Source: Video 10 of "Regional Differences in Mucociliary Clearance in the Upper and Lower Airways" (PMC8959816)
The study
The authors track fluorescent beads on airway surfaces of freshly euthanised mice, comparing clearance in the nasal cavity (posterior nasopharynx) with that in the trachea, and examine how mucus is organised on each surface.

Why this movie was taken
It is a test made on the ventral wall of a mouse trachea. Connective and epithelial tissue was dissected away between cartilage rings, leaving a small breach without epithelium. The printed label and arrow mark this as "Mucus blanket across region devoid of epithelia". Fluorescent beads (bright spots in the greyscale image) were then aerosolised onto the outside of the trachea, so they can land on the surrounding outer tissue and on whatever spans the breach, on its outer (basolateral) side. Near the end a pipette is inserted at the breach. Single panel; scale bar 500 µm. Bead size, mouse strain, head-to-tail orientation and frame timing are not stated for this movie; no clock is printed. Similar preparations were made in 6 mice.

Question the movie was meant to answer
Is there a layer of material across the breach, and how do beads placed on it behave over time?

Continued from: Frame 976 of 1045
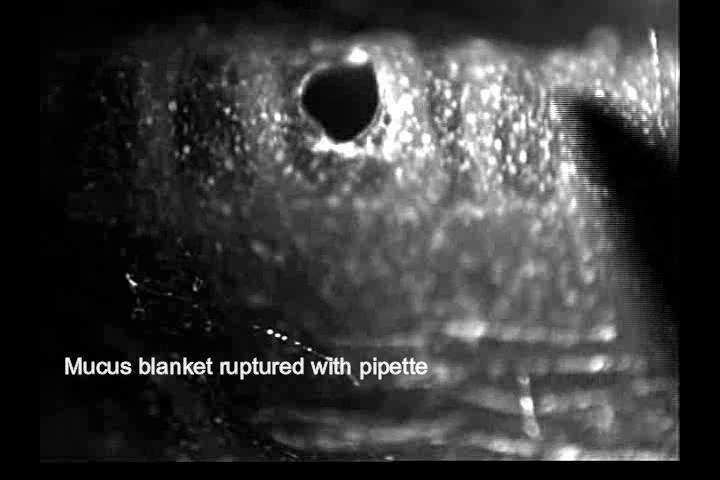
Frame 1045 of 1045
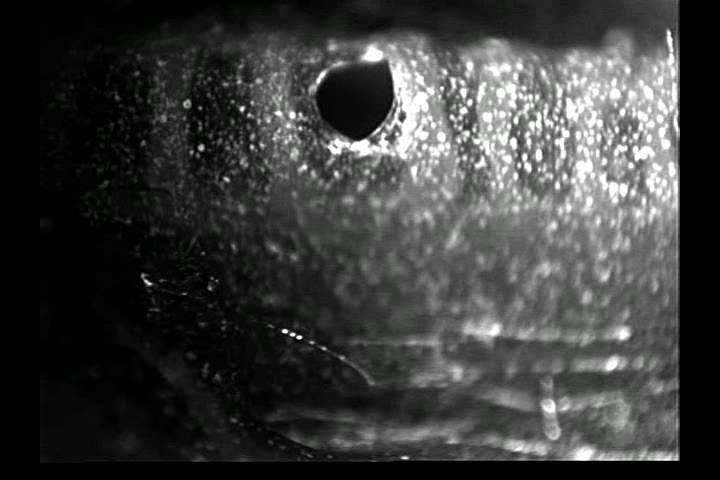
The breach stays open and no layer re-forms across it. By frame 987 the pipette has left the field, yet the interior remains uniformly black through frame 1045, with no highlight, strand or speck returning while the rim is sharp. The earlier reflections and moving specks therefore came from the film that was torn, not from a wet wall beneath, which should still reflect.

Once its anchorage is broken, the film probably cannot re-span so wide a gap without fresh mucus or liquid, and none visibly arrives from neighbouring epithelium. A blanket being fed continuously by ciliated tissue might be expected to send a new edge into the hole; its absence fits a static or tethered layer, though the time covered is short and unknown.

The whole preparation drifts slightly as one piece until about frame 995, then rests. The beads uncovered by the pipette keep their pattern, so the outer coat survived. The movie therefore supports a deformable, tearable layer, probably mucus, on which deposits crept toward one edge, but shows no bead carried across it and no ciliary pulling.

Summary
In the normal trachea, secreted mucus is moved over the epithelium by beating cilia. Here a breach roughly 400 µm wide lacks epithelium, so a layer across it would have to support itself and be pulled by cilia beyond its edges. During the spray (about frames 16–280) the outer wall gained beads that stayed put, as expected without outward-facing cilia, and specks also landed within the breach (about 50–171). Measured against the fixed wall, these specks crept toward one point on the lower rim: a clump slid nearly 50 µm between about frames 183 and 379 and joined the rim, and others moved some 45 µm between 409 and 741. Specks near the opposite edge moved only about 10 µm, tissue less than 2 µm. Strands fanned into the same point. The creep had not stopped at frame 748.

After a cut of unknown length, the surface was smooth (751). Touched by the pipette it bent (923), then tore: by frame 935 an oval hole with a thick free edge had opened, and that edge recoiled about 100 µm in four frames. Material clung to the tip and was drawn into a thread (953). A last ribbon crossed the hole at 973 and was gone by 976. The breach stayed open and black to 1045.

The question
Yes, a layer spanned the breach. It carried specks, tore with a recoiling edge (935–941), stuck to the pipette and drew into a thread (953), and left an empty hole. This behaviour fits cohesive, viscoelastic mucus, but nothing in the movie identifies its molecules.

Beads placed on it moved slightly, toward one rim, and none was followed across. The drift is graded from one edge to the other, so the layer was being stretched or gathered, probably by drainage, drying or tethering, and was not conveyed. In the paper's companion movie of the nasopharynx, specks over the gap all travelled the same way, 140–290 µm in 200 frames, while neighbouring tissue stayed still; playback timing is unknown for both. Pulling by distant cilia is not shown here, although a weak contribution to the creep cannot be excluded.

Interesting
1. The specks creep at a steady pace toward a single point on the lower rim (409–748), diagonal to the airway. The drift is clear; its cause is not. Drying, drainage to a wet edge, or a blocked ciliary pull could each do it. Control humidity, and compare preparations with and without ciliary inhibition while tracking beads over the whole gap.

2. The torn edge recoils quickly but halts short of the rim, and the material draws into a thread that outlasts the sheet (935–975). That suggests elastic mucus stuck to cut tissue, perhaps with strands inside it. The tear and thread are clear; their composition is not. Film at high speed, comparing native mucus, reductant-treated mucus and buffer films, and label mucins and collagen.

3. The layer spans the gap yet does not move as a sheet here, unlike the layer over the nasopharynx. Tracheal mucus could be anchored to its epithelium, or its cilia could transport it in narrow streams that miss the breach. The difference is clear, the explanation very uncertain. Place breaches along and beside a stream of moving beads seen through the intact wall, and test whether the layer then moves.

